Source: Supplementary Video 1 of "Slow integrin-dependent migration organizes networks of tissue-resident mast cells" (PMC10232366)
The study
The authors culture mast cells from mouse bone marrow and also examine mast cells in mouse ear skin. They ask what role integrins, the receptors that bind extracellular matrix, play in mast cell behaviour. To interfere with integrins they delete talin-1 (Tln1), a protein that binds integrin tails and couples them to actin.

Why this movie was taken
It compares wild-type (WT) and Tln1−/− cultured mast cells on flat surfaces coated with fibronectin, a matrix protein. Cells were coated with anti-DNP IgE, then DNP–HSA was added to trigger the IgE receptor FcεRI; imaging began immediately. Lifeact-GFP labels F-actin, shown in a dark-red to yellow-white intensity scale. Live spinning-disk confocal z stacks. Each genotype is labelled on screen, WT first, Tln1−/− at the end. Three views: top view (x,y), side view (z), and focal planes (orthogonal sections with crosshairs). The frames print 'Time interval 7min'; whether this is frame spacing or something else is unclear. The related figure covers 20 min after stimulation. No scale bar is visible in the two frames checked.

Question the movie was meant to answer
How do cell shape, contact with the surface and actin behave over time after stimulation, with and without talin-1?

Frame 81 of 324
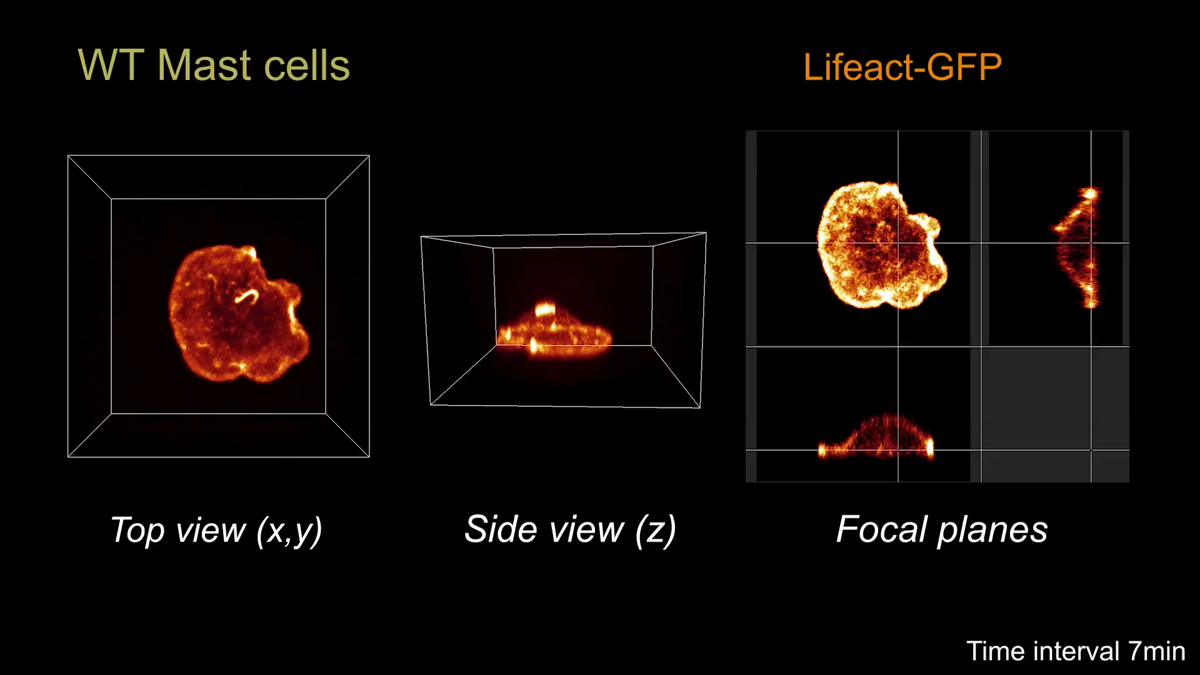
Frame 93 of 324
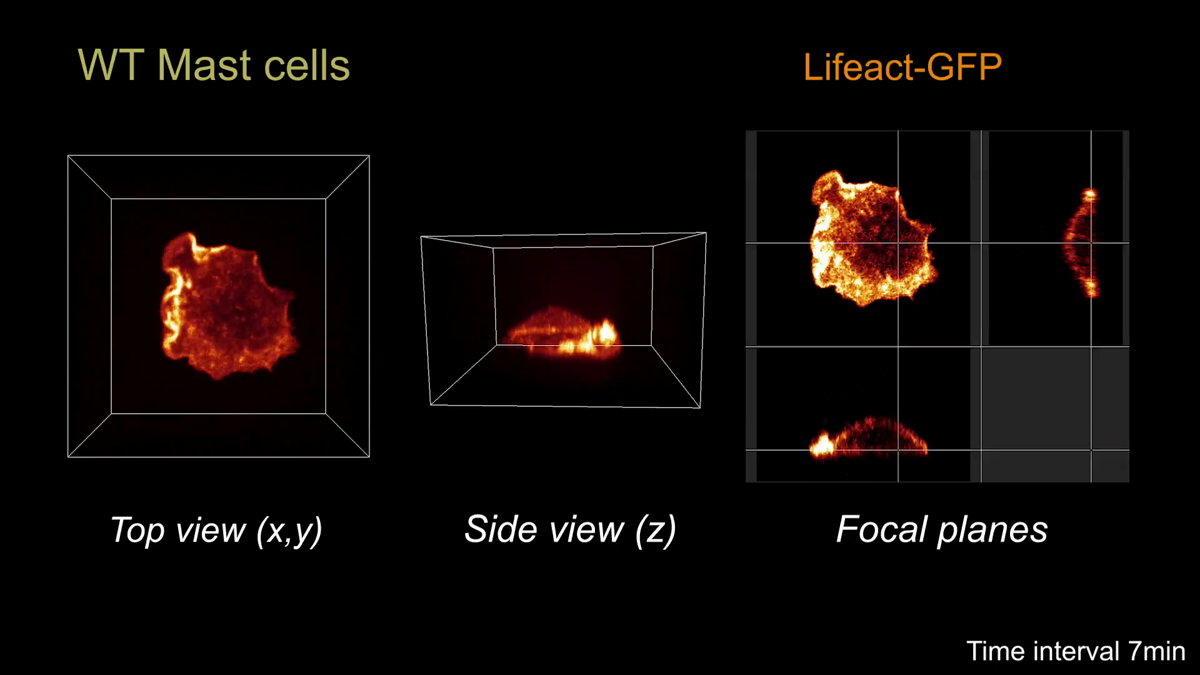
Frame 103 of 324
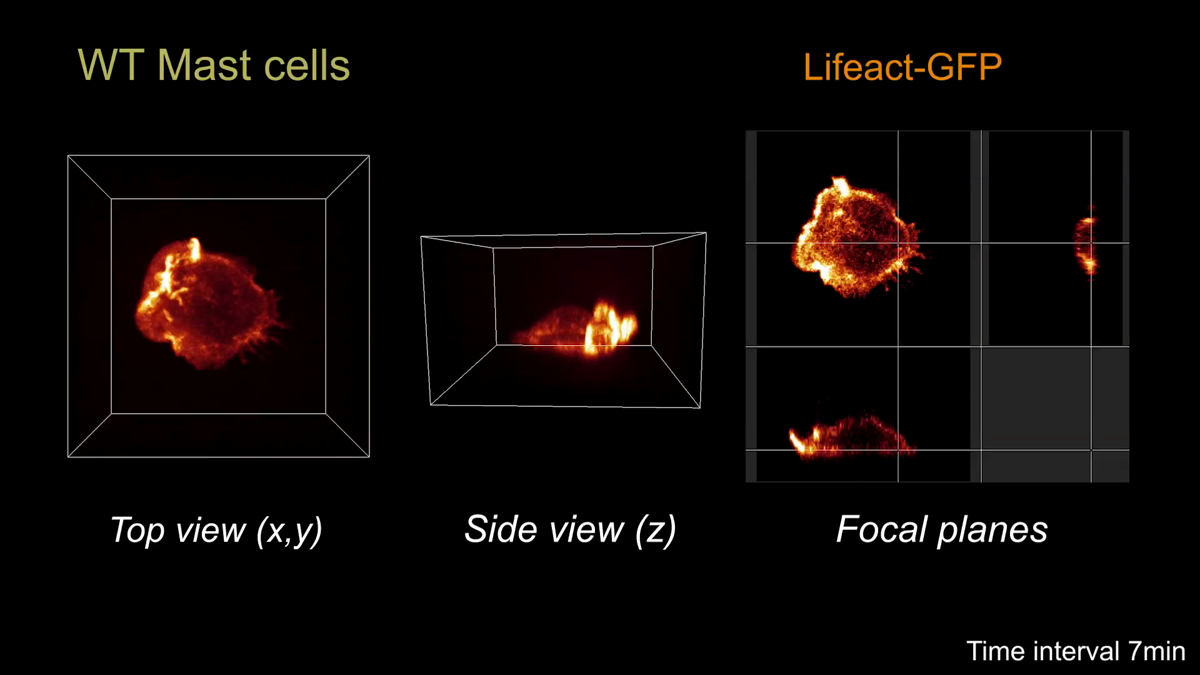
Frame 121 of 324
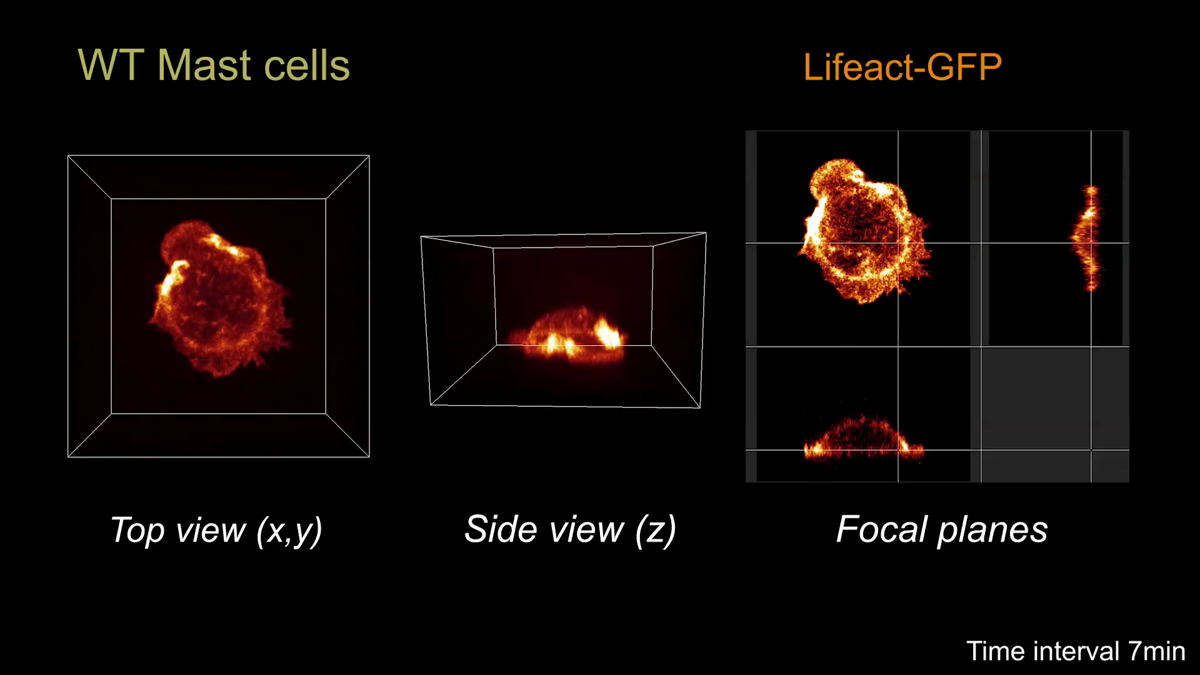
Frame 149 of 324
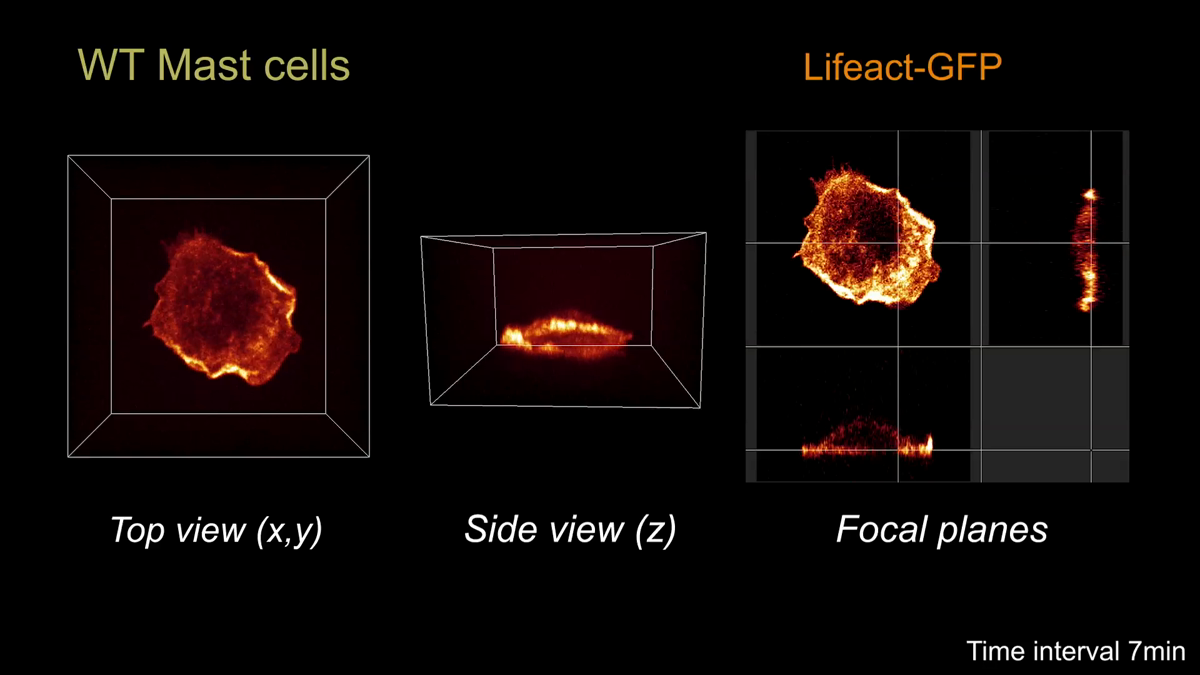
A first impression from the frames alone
The most active edge appears to travel around the cell in one rotational direction instead of jumping randomly. Seen: the tallest or most actin-rich edge is on one flank (about 89-113), then at the neighbouring lobe (about 120-136), then on the side beyond that lobe (about 144-152), then at the next corner and lower lobes (about 152-167). That is roughly one circuit in a single sense. Established: stimulated mast cell lines can carry travelling cortical actin waves, and lateral protrusion waves occur in other spreading cells. Inference: an excitable Rac/Cdc42-actin wave could be circulating along the edge, with each ruffle leaving a refractory zone behind it. Against this, the opposite skirt already advances during 113-128, so two sites can be active together and the order could be chance in one cell.

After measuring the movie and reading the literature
Mast cell ruffles switch sites, not steadily rotate
In one spreading mouse mast cell the brightest ruffling edge appears at the lower right, left, top and then lower right again, but at all three changes the old patch fades in place while new ones rise elsewhere, so the movie does not show a single wave circling the cell.

A wild-type mast cell flattens on fibronectin and throws up ruffles. The first reader saw the tallest edge go round once and suggested a circulating actin wave. The test this needs, many stimulated cells with Rac or Cdc42 reporters, cannot be run: there is one wild-type cell, and 0 of 3 other movies opened offers a comparable second.

The sites are real in both the matrix plane and the top projection. Actin is brightest on the left at frames 90-119, the top at 125-143 and the lower right at 147-163. From frame 85 the bearing sums to about one turn.

The bright edge does not travel between them as one focus. In 3 of 3 changes of site, in both views, the old focus fades where it stands while others brighten elsewhere. At 116-124 the left and top foci shine together. At 142-147 the top fades while foci appear on both sides of the cell, and the rim is almost symmetric, so the sense of that change is barely defined. Two or more foci are present in 54 or 58 of 79 frames. A simulated rotating patch gave 78 clockwise steps and none back; the cell gave 40 and 16, or 34 and 25.

Several results go against me. Most steps are clockwise. The left focus drifts clockwise during its dwell (+59 and +26 degrees), and the top focus moves clockwise at 122-128. The whole-cell dipole is clockwise beyond random dwells (p=0.02 and 0.047, uncorrected), though not when finer modes are included. Edge velocity shows no direction, but that test found a simulated 5-pixel lobe in only 1 of 5 runs. Three random changes agree in sense one time in four, so a weak bias is neither shown nor excluded.

The frames fit local ruffles that rise and fade at separate sites, with spread along both flanks. Rim brightness is weakly anticorrelated with outward motion, so brightest does not mean most advancing. That each site protrudes and folds back, and that one site's retreat helps the next, is inference. Rac, Cdc42 and a refractory zone are untested.

The source paper reports spreading and onset of migration; its Fig. 1g and Extended Data Figs 1 and 3 contain no analysis of edge order. The nearest paper, PMC2581916, already reports lateral travel of edge activity, sometimes around a whole fibroblast. What remains is a one-cell description of ruffle switching in a primary mast cell.

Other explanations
1) One circulating Rac/Cdc42-actin wave with a refractory zone, about 5%. For: near-360 sum, dipole index p=0.02-0.047 uncorrected, clockwise first dwell and 285 to 320 movement. Against: 0 of 3 site changes look like one moving focus in both views; simultaneous foci; rim nearly symmetric at 145. Edge velocity is only weak evidence against (control detects large lobes only). Refractoriness and the GTPases: untested.
2) Lateral waves starting at several sites and spreading both ways, about 13%. For: frames 117-149, both flanks; both-sided foci at 145. Against: few events, 1 cell; foci often stationary.
3) Order imposed by a polarity reversal at onset of migration toward lower right, about 5% as the sole cause; it could also accompany the best explanation. For: near-opposite last two sites. Against: one reversal, then recording ends.
4) Display or segmentation artefact, about 2%. Same sites in plane and projection after per-frame normalisation.

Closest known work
Nearest: PMC2581916 (opened). Spreading fibroblasts have zones of periodic contraction that move laterally at a mean 0.38 um/s, some around the whole circumference, with coherence lost over time. Same: edge activity changing position in a spreading cell; the full-circuit idea. Differs: fibroblasts, fast contractions, true propagation. It cites Dobereiner 2006, not opened.
PMC6705860 (opened): in microglia an active zone of peripheral ruffles shifts along the leading front and is linked to turns. Same: shifting ruffle zone in an immune cell. Differs: about 6 s oscillation, polarised crawling cells.
PMC11378572 (opened): Cdc42-dependent ventral actin waves in RBL-2H3 mast cells, periods of tens of seconds. Same: mast lineage, actin. Differs: ventral cortex, not order of rim ruffles.
PMC7407199 (opened): local Rac1 activation gives protrusion with lateral spread in fibroblasts.
PMC6413885 (abstract only): excitable-network waves organise protrusions.
Left as new: at most a description of ruffle site switching in one FceRI-stimulated primary mast cell; no new principle.

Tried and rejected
My first draft said the first dwell was nearly fixed; its net drift is +59 / +26 deg clockwise, now stated. It also leaned on edge velocity; the added control shows that test misses small lobes. I also dropped an argument against a refractory zone from repeated lighting: intervals of 15-30 frames do not exclude one. Fixed-threshold top-view segmentation lost the cell in some frames and was replaced. Neighbour lags had mixed signs (median +2.5 / +1 frames, nominally clockwise) and give no usable speed. Absolute angular speed rejected: frame interval unresolved. First script ran out of memory.

